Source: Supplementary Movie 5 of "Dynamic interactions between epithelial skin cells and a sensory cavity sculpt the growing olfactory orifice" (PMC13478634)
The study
The authors examine how the olfactory orifice, a hole in the skin that prefigures the nostril, grows and takes shape above the olfactory placode in zebrafish embryos. Beneath the hole, placode cells form a rosette around a central cavity. They use live imaging, laser ablation, drugs and genetic tools acting on one tissue or the other.

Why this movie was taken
It documents the biphoton laser ablation aimed at a subset of meYFP-positive rosette neurons at 32 hours post-fertilisation. The live embryo is Tg(omp:meYFP); Tg(krt5:Gal4-ERT; uas:RFP). Green is membrane YFP in olfactory placode neurons; magenta is RFP in skin cells. After a title card, z-stacks taken before and just after ablation are shown; the later one is labelled "After ablation". Successive frames within a stack are depths, not times: dorsal view, most dorsal section first, going ventral, 1 µm steps. A green dot marks the targeted region; a white arrow marks the meYFP-positive axon bundle growing in the brain. A scale bar is drawn; its length is not in the text available.

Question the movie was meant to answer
How do the green and magenta signals compare, section by section, between the stacks before and after ablation?

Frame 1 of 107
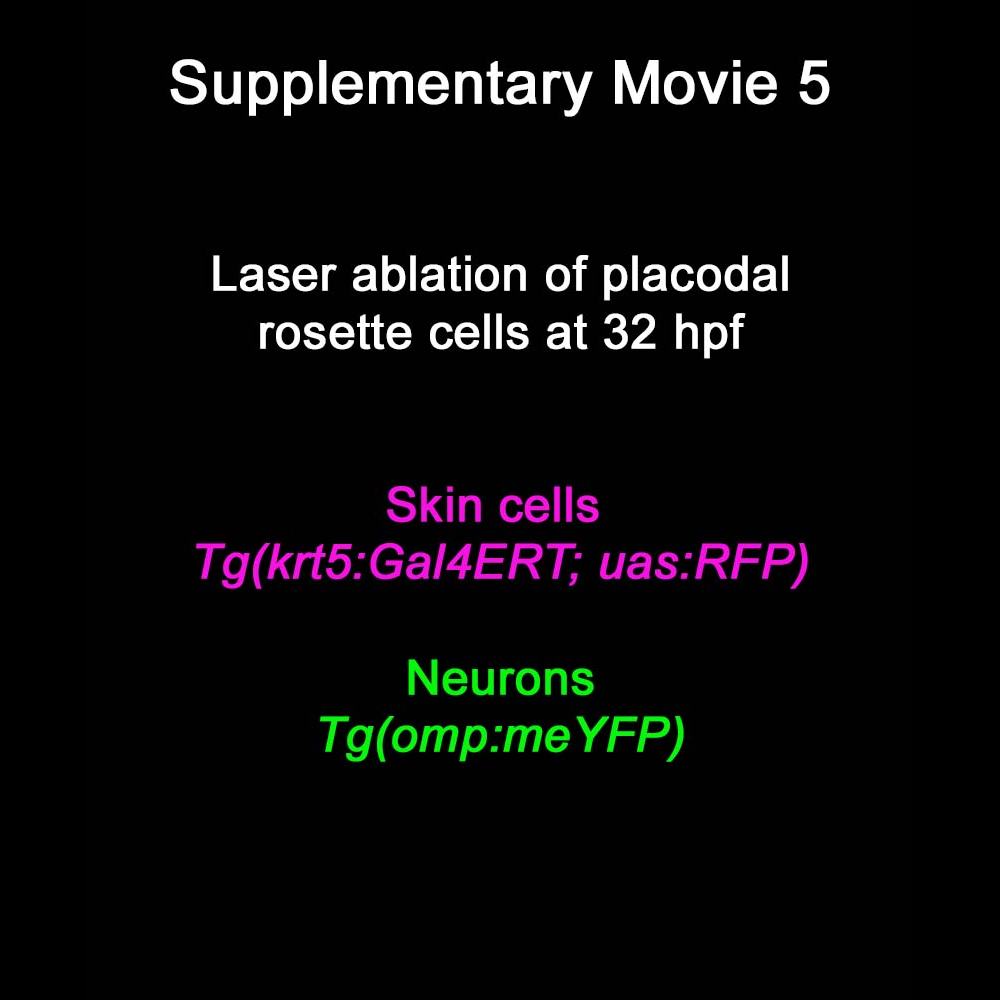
The zebrafish olfactory placode at 32 hpf is a cluster of young neurons and other cells lying beneath the skin, with some cells arranged as a rosette around a central cavity. The olfactory orifice forms in the skin above it, and will let odorants in the surrounding water reach the sensory cells. From other work, olfactory neurons are bipolar: a dendrite points toward the surface, while an axon runs in a bundle to the brain. Opening the hole therefore requires two tissues to cooperate, with skin cells parting or rearranging over the rosette, perhaps in response to pulling, pushing or signals from below.

The experiment probes that dependence by destroying some rosette neurons with a focused two-photon laser, which should confine damage in depth and spare the overlying skin. Membrane YFP driven by omp reports the neurons, including their axons; RFP driven through krt5 reports skin cells. Lost YFP with preserved RFP would support a selective hit, although bleaching can also remove YFP without killing a cell.

This frame is only the title card, naming the ablation, its stage and the two reporters. It shows no tissue, so the state of the rosette, orifice and axons before ablation cannot yet be judged.

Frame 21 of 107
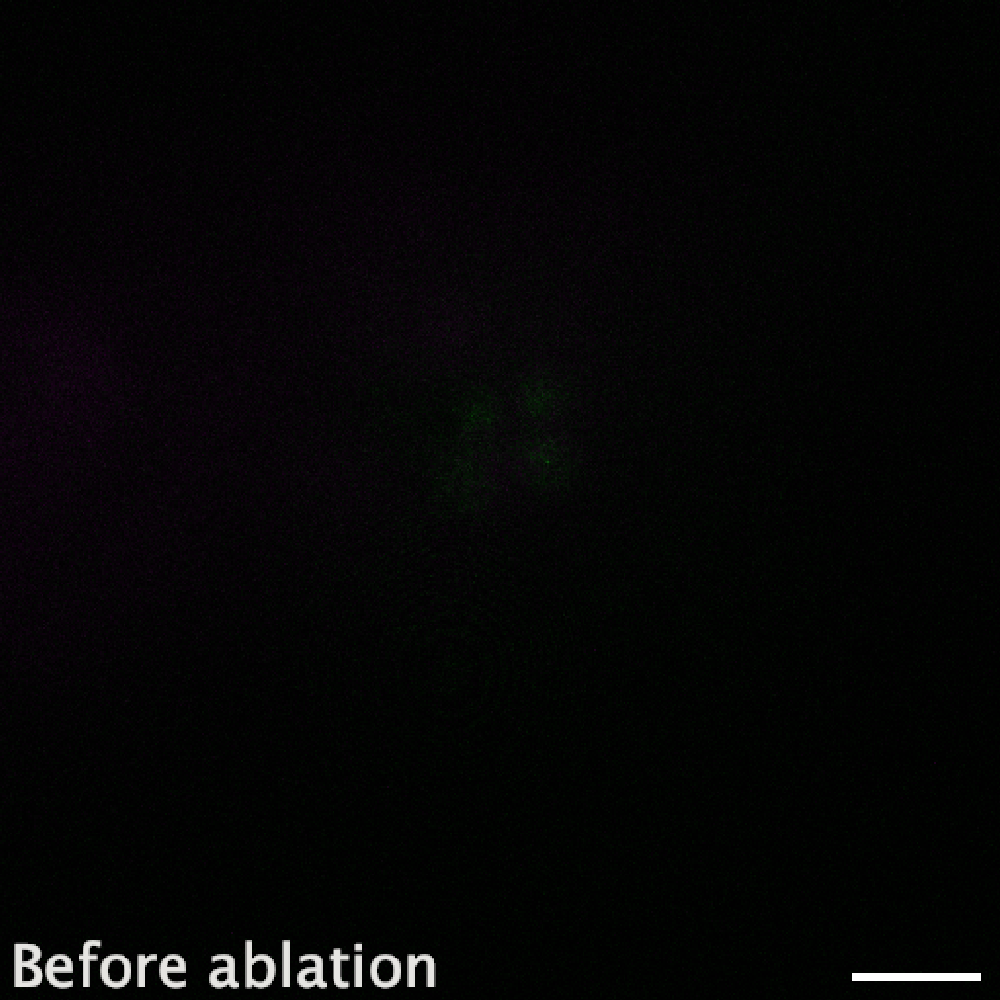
The placode is still intact here: this is a superficial section through the dorsal side before the laser was used, so what differs from section to section will be depth, not development. The section probably lies at or just above the tops of the tissues. The omp:meYFP neurons give only a few very faint, blurred patches around a dimmer centre, with no resolvable membranes, so most of this light probably comes from neurons lying deeper. The patches could be the dorsalmost neurons or their dendrites, but the dim centre cannot yet be called the rosette cavity.

The krt5-driven RFP is a diffuse haze, strongest well to one side of the neurons, with no skin cell outlines. As skin covers the placode, its weakness here probably means that the curved surface is still out of focus, though patchy transgene expression could contribute; it is not evidence of an open orifice. No axon bundle is recognisable at this level.

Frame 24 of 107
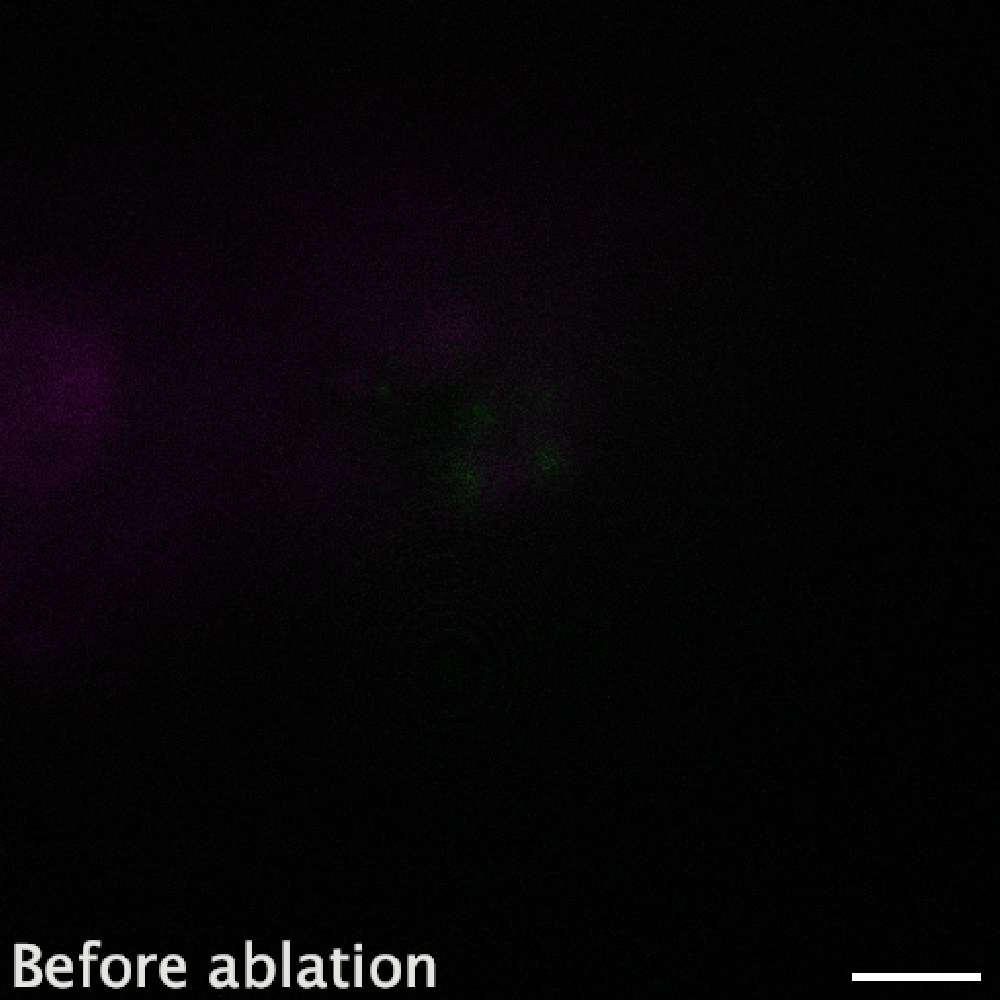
The section has moved about 3 µm ventrally, and the plane is beginning to enter the skin over and around the intact placode. The krt5-driven RFP strengthens steadily, most in a rounded patch well to one side of the neurons, probably one or a few strongly expressing skin cells coming into focus. Fainter RFP patches also emerge beside the YFP signal and between its patches. Skin cells may therefore lie around and over the rosette, but without cell outlines, an orifice rim cannot be traced.

The meYFP does not brighten in the same way: one of the four patches fades while the others persist. This weakens my earlier idea that most of this light was blur from deeper neurons, which should grow with depth; some may come from superficial neuronal tips or from autofluorescence. A small YFP spot sharpens next to an RFP patch, perhaps a dendrite tip or a membrane fragment. No axon bundle is visible yet.

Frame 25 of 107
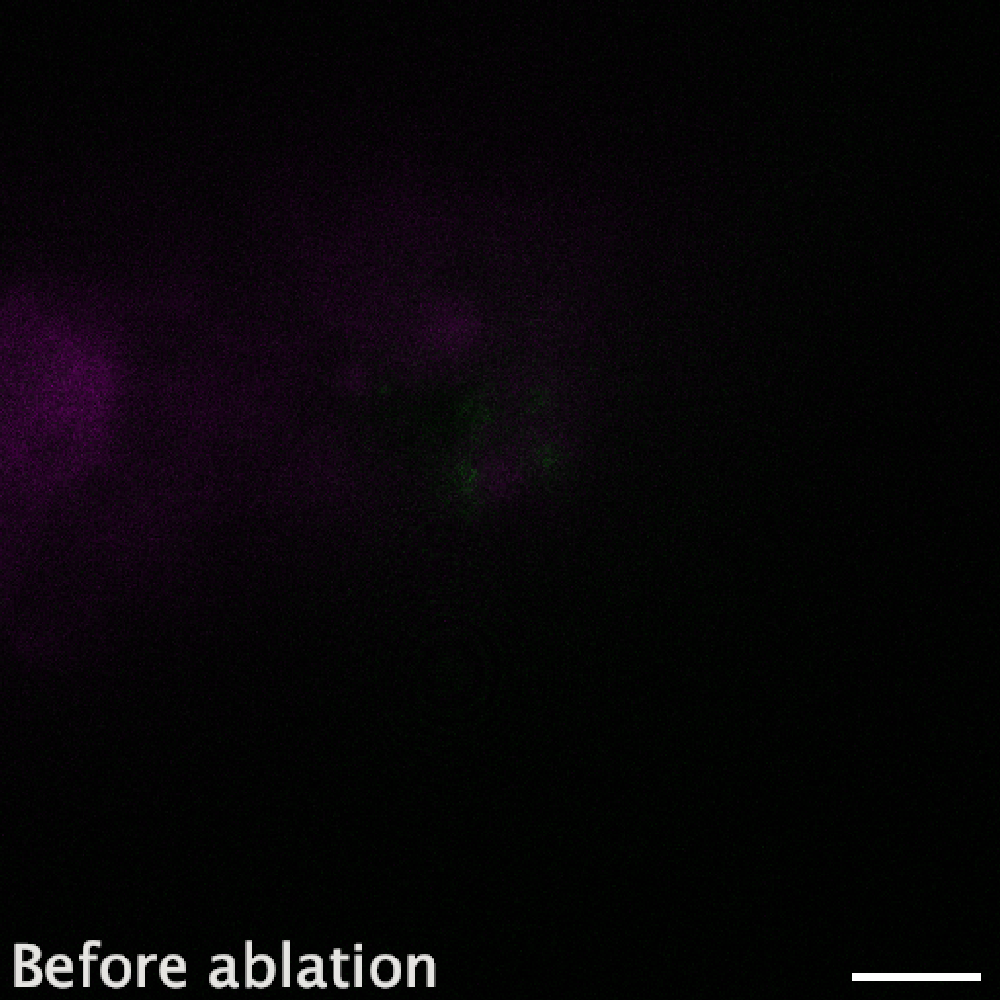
Skin cells come further into focus 1 µm deeper, while the superficial meYFP structures begin to drop out. The krt5-driven RFP rises in the large patch beside the placode, whose edge facing the neurons is now better defined, and in smaller patches bordering and lying between the YFP spots. The small YFP spot fades and the other patches become no brighter, so these structures probably span only a few micrometres in depth. That fits dendritic tips or other thin neuronal parts near the surface better than cell bodies. Because they peak before the nearby skin signal does, autofluorescent surface material remains possible.

RFP strengthens around a dim area next to the YFP patches but hardly within it. This could be an early hint of the orifice, or simply skin cells that lack the reporter or lie deeper; no continuous rim of cells is visible yet. Neither a rosette nor an axon bundle can be resolved.

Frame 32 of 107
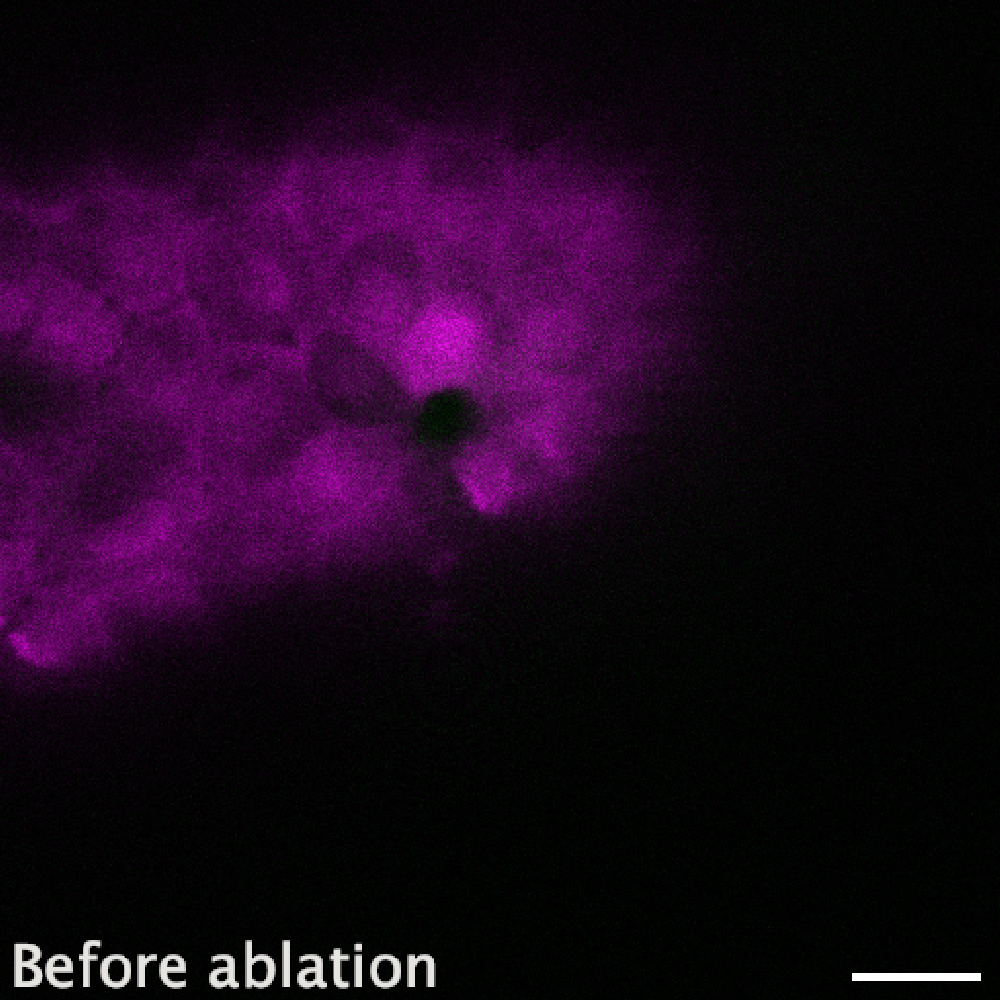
The skin now proves to contain a discrete opening, the olfactory orifice, already present before ablation. About 7 µm deeper, krt5-driven RFP fills in as a sheet of skin cells around a small, rounded gap lacking RFP. This strengthens the earlier hint of an opening; a wholly unlabelled cell is now less likely, because faint YFP fills the gap, probably from neurons below. The gap narrows from a broad, ragged area to a compact hole, consistent with a funnel-shaped entrance, though curved skin coming into focus would contribute.

Neighbouring rim cells differ strongly in RFP, one bright and one dim, as expected of mosaic Gal4-driven expression. The weakly labelled side of the rim may therefore be dim cells rather than a break. The superficial YFP patches have vanished as the skin sharpened, and some lay over what is now skin, so surface autofluorescence looks likelier than dendrite tips. The rosette and axons remain deeper.

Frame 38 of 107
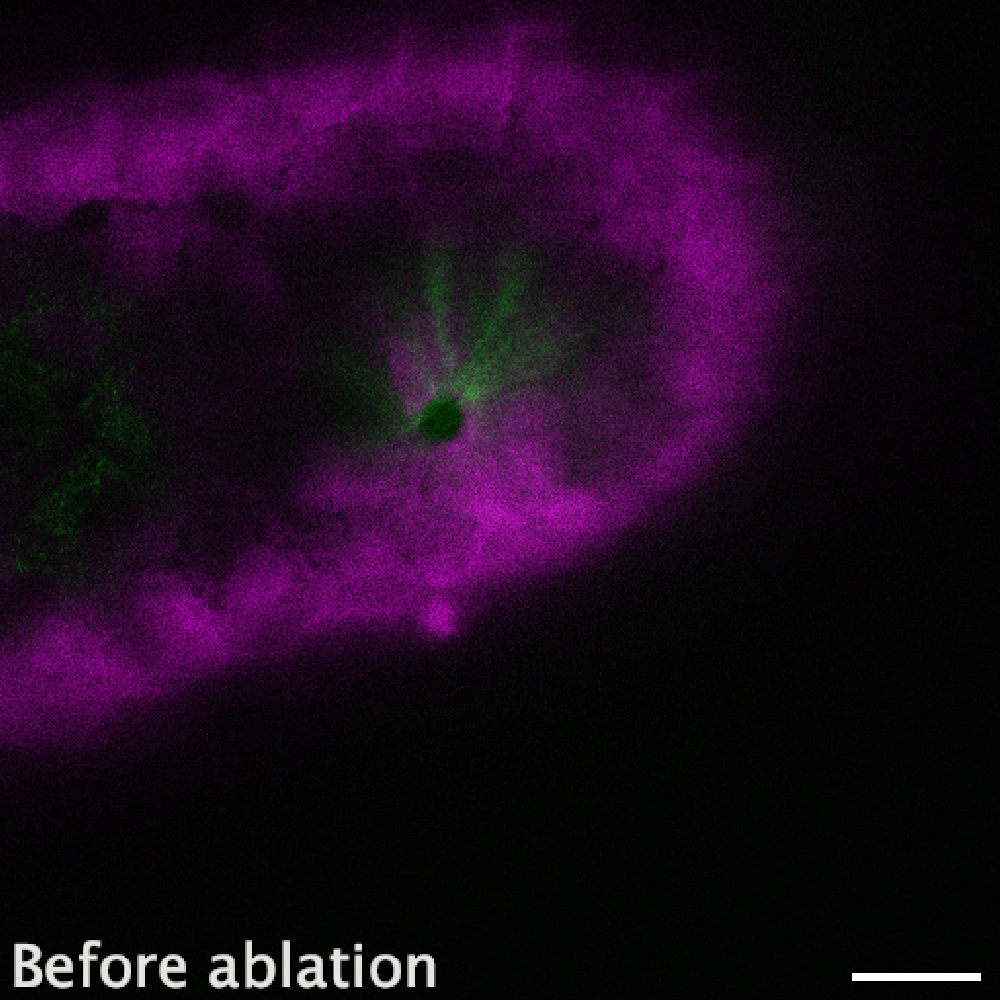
The placode neurons now come into view, with their processes converging on the orifice, so the skin opening and the rosette share one axis. Over these 6 µm, meYFP appears first right beside the rim, then extends outward as radiating streaks. The processes are therefore shallowest at the hole and slope down away from it, as expected of dendrites running from deeper cell bodies to a common apical centre. That arrangement would bring sensory endings to the water, and could let neurons pull on or anchor the rim.

The opening persists but narrows by about a quarter as the plane descends, suggesting a short, tapering channel leading toward the rosette cavity. RFP retreats to the head's curved margin as the plane passes beneath the skin, but remains beside part of the hole. There, skin may dip inward or the section may be tilted, which could also hide dendrites on that side. Speckled YFP far from the placode is of uncertain origin; no axon bundle is identifiable.

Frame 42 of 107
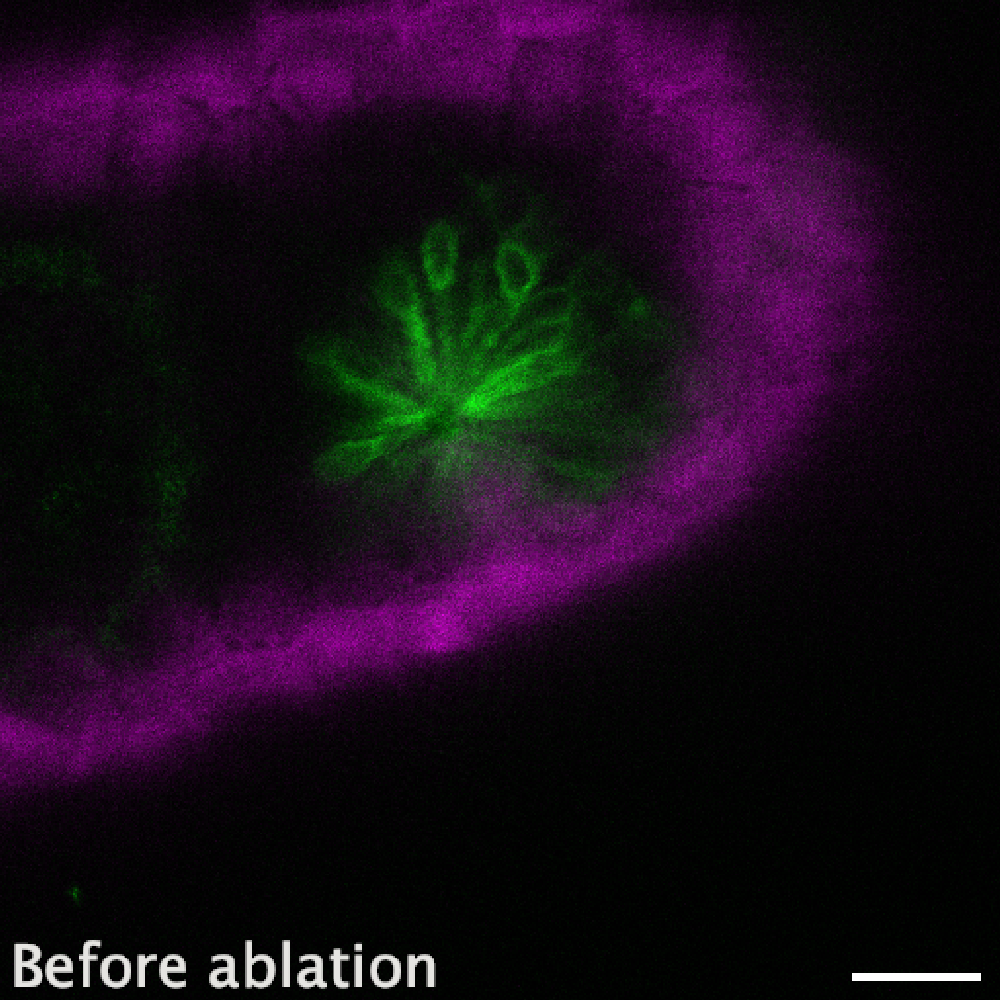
The rosette now resolves as individual bipolar neurons: 4 µm deeper, two streaks that ran from the orifice end in rounded cell bodies, outlined by meYFP-positive membrane around unlabelled interiors. These bodies sharpen only after their dendrites, confirming that the neurons slope down and outward from a shared apical centre. YFP is strongest there, where many dendritic membranes are probably packed together.

The clear hole loses its crisp edge and is largely replaced by converging dendrites, with only a small dim centre left. The skin opening therefore leads directly onto the neurons' apical ends, a contact through which the rosette could transmit force to the rim.

RFP beside the hole fades as faint YFP processes emerge there, supporting the idea that dipping skin or a tilted plane had hidden neurons on that side. The rosette is thus probably more complete than it first looked. No axon bundle is identifiable; faint YFP beyond the cell bodies may belong to other neurons.

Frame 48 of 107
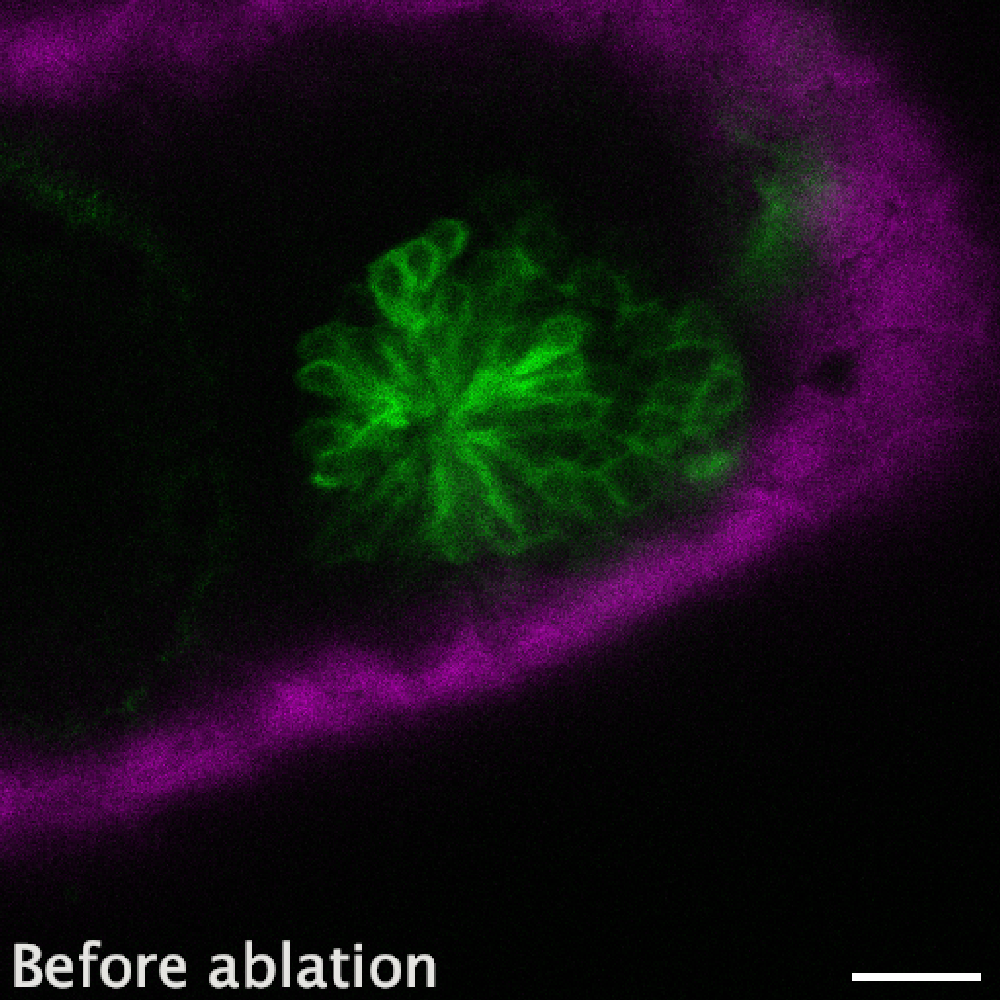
The rosette is now complete: 6 µm deeper, meYFP-positive neurons radiate around the full circle. The side that was faint fills with processes as the skin's RFP withdraws from it, confirming that overlying skin and a tilted plane had hidden those neurons. A narrow dim centre persists where the processes meet, probably the top of the cavity, so a laser hit on one sector could be judged against intact neighbours.

A second group of cells emerges gradually on the side toward the head's curved margin. They are rounded, packed and more weakly labelled, and few point clearly at the centre. They may include the unipolar neurons that this line also labels in the ventromedial placode, outside the dorsolateral rosette (PMC11666240), or be rosette neurons cut across their bodies.

The distant speckled YFP now follows a smooth arc around a large rounded structure, perhaps the eye, so it is probably autofluorescence. A separate hazy YFP patch brightens beside the skin; its identity is unclear, and no axon bundle can be traced. A small RFP-free spot in the skin is probably an unlabelled cell or gap, distinct from the orifice.

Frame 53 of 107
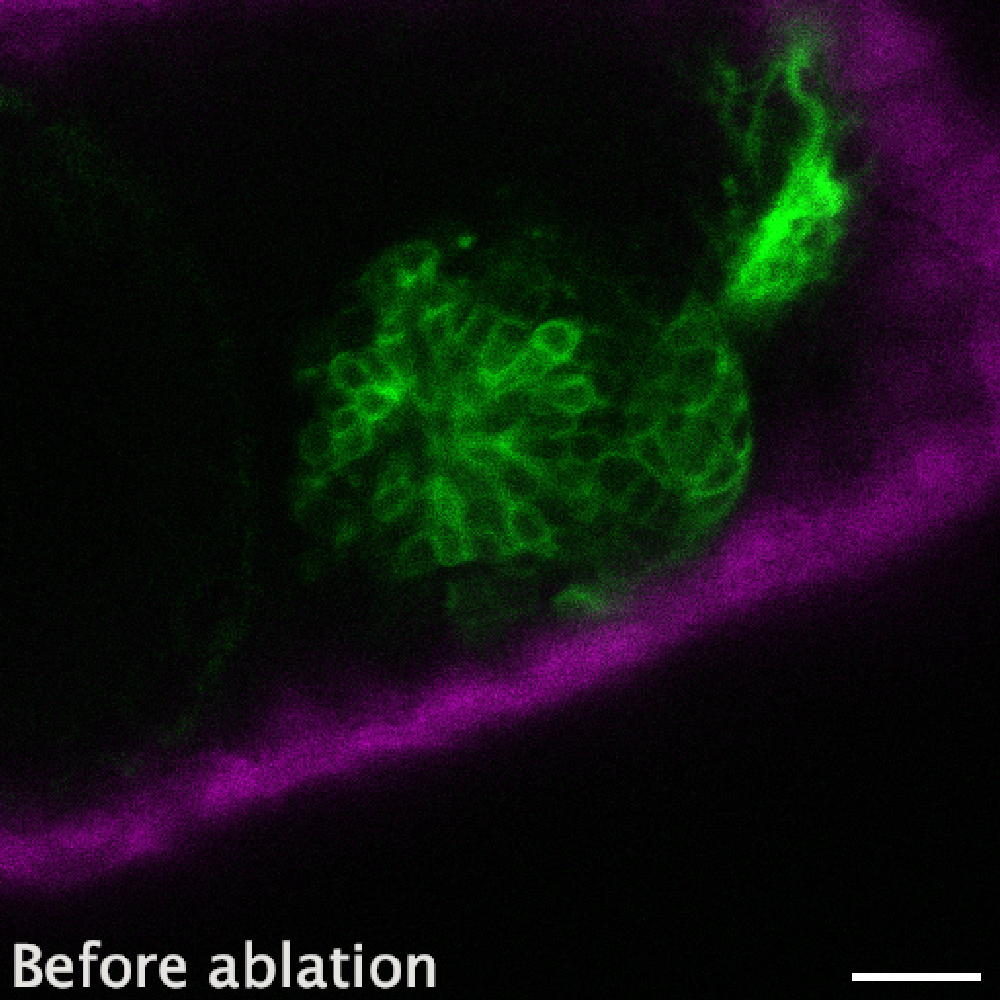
The neurons' projections into the brain now appear: over 5 µm, the hazy patch just inside the skin sharpens into an intense meYFP meshwork with thin, branching fibres running away from the placode. No rounded cell bodies are obvious in it, so it is probably the axon bundle and its arbours at the front of the forebrain, where the olfactory bulb will form. Its brightness fits many fine axon membranes packed tightly together. It tapers toward the second cell group but does not clearly join it, so the connection probably lies deeper.

In the rosette, dendritic streaks give way to closed membrane outlines as the plane enters more cell bodies, while dendrites still converge on the dim centre. The second group resolves into tightly packed cells with a smooth, curved outer border, where some look flattened. A few small YFP dots persist at the rosette's edge, perhaps axons or cell-body tips cut across. The RFP-free spot in the skin blends into unlabelled tissue as the skin recedes.

